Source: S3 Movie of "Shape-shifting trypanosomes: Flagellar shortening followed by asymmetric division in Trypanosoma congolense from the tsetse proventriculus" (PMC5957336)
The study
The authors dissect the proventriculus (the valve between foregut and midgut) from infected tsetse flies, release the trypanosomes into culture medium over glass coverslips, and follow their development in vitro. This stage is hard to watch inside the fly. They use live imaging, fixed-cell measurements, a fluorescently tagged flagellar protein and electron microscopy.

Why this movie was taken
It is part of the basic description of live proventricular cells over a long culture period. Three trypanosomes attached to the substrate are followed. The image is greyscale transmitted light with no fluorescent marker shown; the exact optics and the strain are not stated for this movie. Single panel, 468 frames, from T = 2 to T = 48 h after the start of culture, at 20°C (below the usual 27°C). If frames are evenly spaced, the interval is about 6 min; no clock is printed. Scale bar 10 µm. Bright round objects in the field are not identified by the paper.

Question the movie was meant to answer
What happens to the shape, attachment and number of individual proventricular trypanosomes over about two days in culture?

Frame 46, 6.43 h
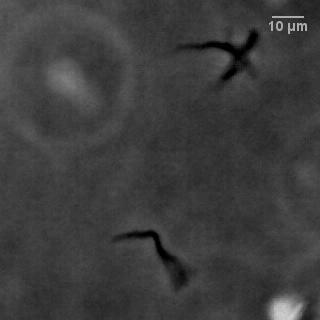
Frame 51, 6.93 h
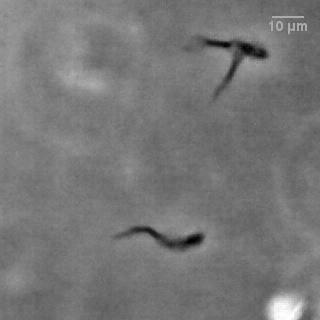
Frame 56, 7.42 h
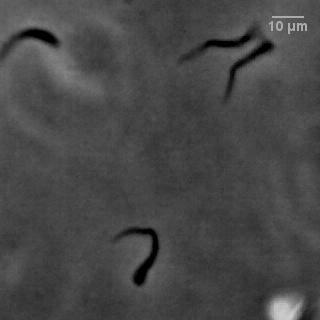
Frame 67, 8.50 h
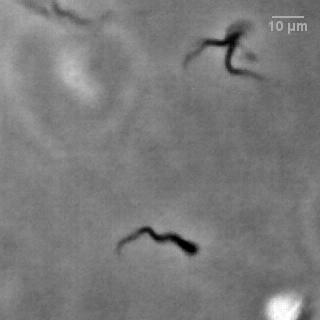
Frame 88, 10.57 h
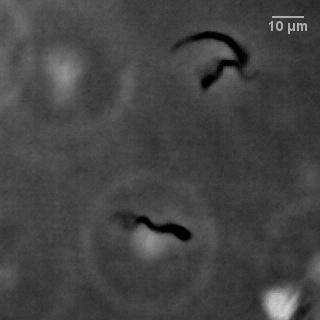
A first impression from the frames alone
The grip shifts rearward along the cell: the part ahead of it lengthens while the part behind collapses. Seen: the notes' measurements put about 9 µm ahead of the hinge and 25 µm behind at 3.6 h, about 13 and 14 µm at 21.4 h, and roughly 14-16 µm and 8 µm by 38.8-39.8 h. The gripped place on the glass moved only about 2 µm from 8 h to 38.8 h. Inference: uniform shortening, or contraction confined to the rear, cannot lengthen the front. The cell must also have slid forward over its adhesion, or the patch must have been rebuilt further back along the flagellum. This also explains why mobility reverses, from a swinging rear to a waving front. It suggests that adhesion in settled cells can move relative to the flagellum without letting go. The notes mention sliding but do not make the point that the front lengthens. The hinge is inferred from converging postures, and the blurred front limits precision.

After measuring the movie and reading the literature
Settling parasite's foothold moves from tip to mid-body
As one trypanosome settles on glass, the still spot where it seems to be held moves from near its front tip to mid-body while its rear shortens; the paper already describes this shift, and only two of four measured cells clearly show it.

When trypanosomes leave the tsetse proventriculus and settle on glass, they hold on by the flagellum while the whole cell shortens. The first reader proposed that in the lower cell the held point moves rearward along the body, so that the front lengthens while the rear collapses.

The decisive tests of sliding, a mark on the flagellum and an image of the contact, cannot be run on these files. Of the tests that can be run, one limits the claim: across four cells of the same recording, the hinge moves back along the cell in 4 of 4 at six threshold settings, but the whole still zone leaves the tip in only 2 of 4. In cells A and B its front edge stays at, or returns to, the tip, which fits a widening hold better than a moving one.

For the lower cell the observation holds. After correcting 22 µm of drift, maps show a still front and swinging rear early, and a still rear and waving front late. Tip-to-grip distance rises from 7.5 µm to a peak of 16.4 µm at frames 251-290, then falls to 14.2; length behind the hinge falls from 21.6 to 5.9 µm by frames 251-290. Over frames 1-50 total length hardly changes, so about 4 µm passes from rear to front. A faint early tip does not explain this: the tip advances about 5 µm at every darkness cut. That transfer at constant total was seen only in this cell; in the other three, total length falls meanwhile.

So a moving pivot is seen. That it is the adhesion, and that the body slides over a patch fixed on the glass, is inferred. The glass reference is good to about 3 µm. In the paper's fixed cells the depot of rod protein stays about 10 µm from the front while its distance to the rear falls from 18.9 to 10.2 µm, which supports loss behind the hold but not lengthening ahead of the depot.

The core point is published: the source text and this movie's legend say attachment moves from the anterior tip to mid-region and the front is freed. The figures opened do not track it per cell. Leishmania offers a precedent for sliding, with cells fixed at one surface point while the attachment slides along the flagellum. What remains is a per-cell measurement, the difference between cells, and the open question of sliding, widening or patch turnover. Times are nominal because the S2 and S3 captions disagree on the clock.

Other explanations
1. Widening, then peeling at the front: adhesion spreads rearward and the tip may let go later. For: fits A and B best (2 of 4; front edge stays at or returns to the tip while the hinge moves back), and the lower cell's still stretch is 12 µm at frames 37-50. Against, in the lower cell: peeling alone would not move the tip forward. About 0.45 as an important contributor; not exclusive of the main reading.

2. Distal tip growth plus separate rear shortening. For: PFR length rises from 26.6 to 30.3 µm between 0 and 2 h. Against: it falls after 2 h in the paper's population. Single-cell growth is not excluded. About 0.15.

3. Faint tip missed early. Against: same advance at four darkness cuts. For: changing the cut moves other cells' lengths by 1-5 µm, so it adds error. About 0.15 for a major effect.

4. Stage drift or moving reference: about 3 µm in glass position, none in length along the cell. About 0.03 for the shift, but it limits 'fixed on the glass'.

5. Pivot is only a bending point, not contact. Not testable in these pixels; less likely because the paper shows detergent-resistant flagellar attachment. About 0.1.

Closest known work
PMC5957336 (source, opened): nearest. Same movie, same tip-to-middle shift, same freed front. Lacks per-cell lengths, the glass frame and the sliding question.

PMC10195081 (Leishmania haptomonads, opened): cells stay 'more stably fixed to a specific point on the surface' while 'the attachment region appeared to slide along the length of the flagellum'; the flagellum then disassembles. Same: fixed spot with adhesion moving along the flagellum. Differs: species, often a flagellar loop, and a very short final flagellum; here the held point ends mid-cell with a free front.

PMC11520290 (Crithidia, opened): first adhesion near the flagellum base, later a plaque at the tip of the shortened flagellum.

PMC10919850 (T. congolense REG9.1, opened): control of attachment; passages read do not describe the site moving.

PMC11322530 (KIAPs): seen in search only.

Left as new: per-cell lengths, the 4 of 4 versus 2 of 4 split between hinge and whole still zone, and the rough constancy of the pivot on the glass.

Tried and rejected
First automatic traces ran into the bright halo or swapped ends; redone, but late traces stop short of the vacuole, so late rear and total lengths from it are not used. A first S2 debris tracker failed. Debris as a perfectly stationary reference was rejected: it shifts about 2-3 µm against specks. The first submission's statement that the grip shift repeats in all four cells was narrowed after a check: true of the hinge only. In a check some early B and left-cell windows had impossible totals (18-20 µm); a check drops traces under 17 µm and starts at frame 13. Tip-to-hinge is not monotonic in a check: A 16.7 then 14.3, B 13.2 then 12.3 µm. The overlapping S3 upper pair was not traced.

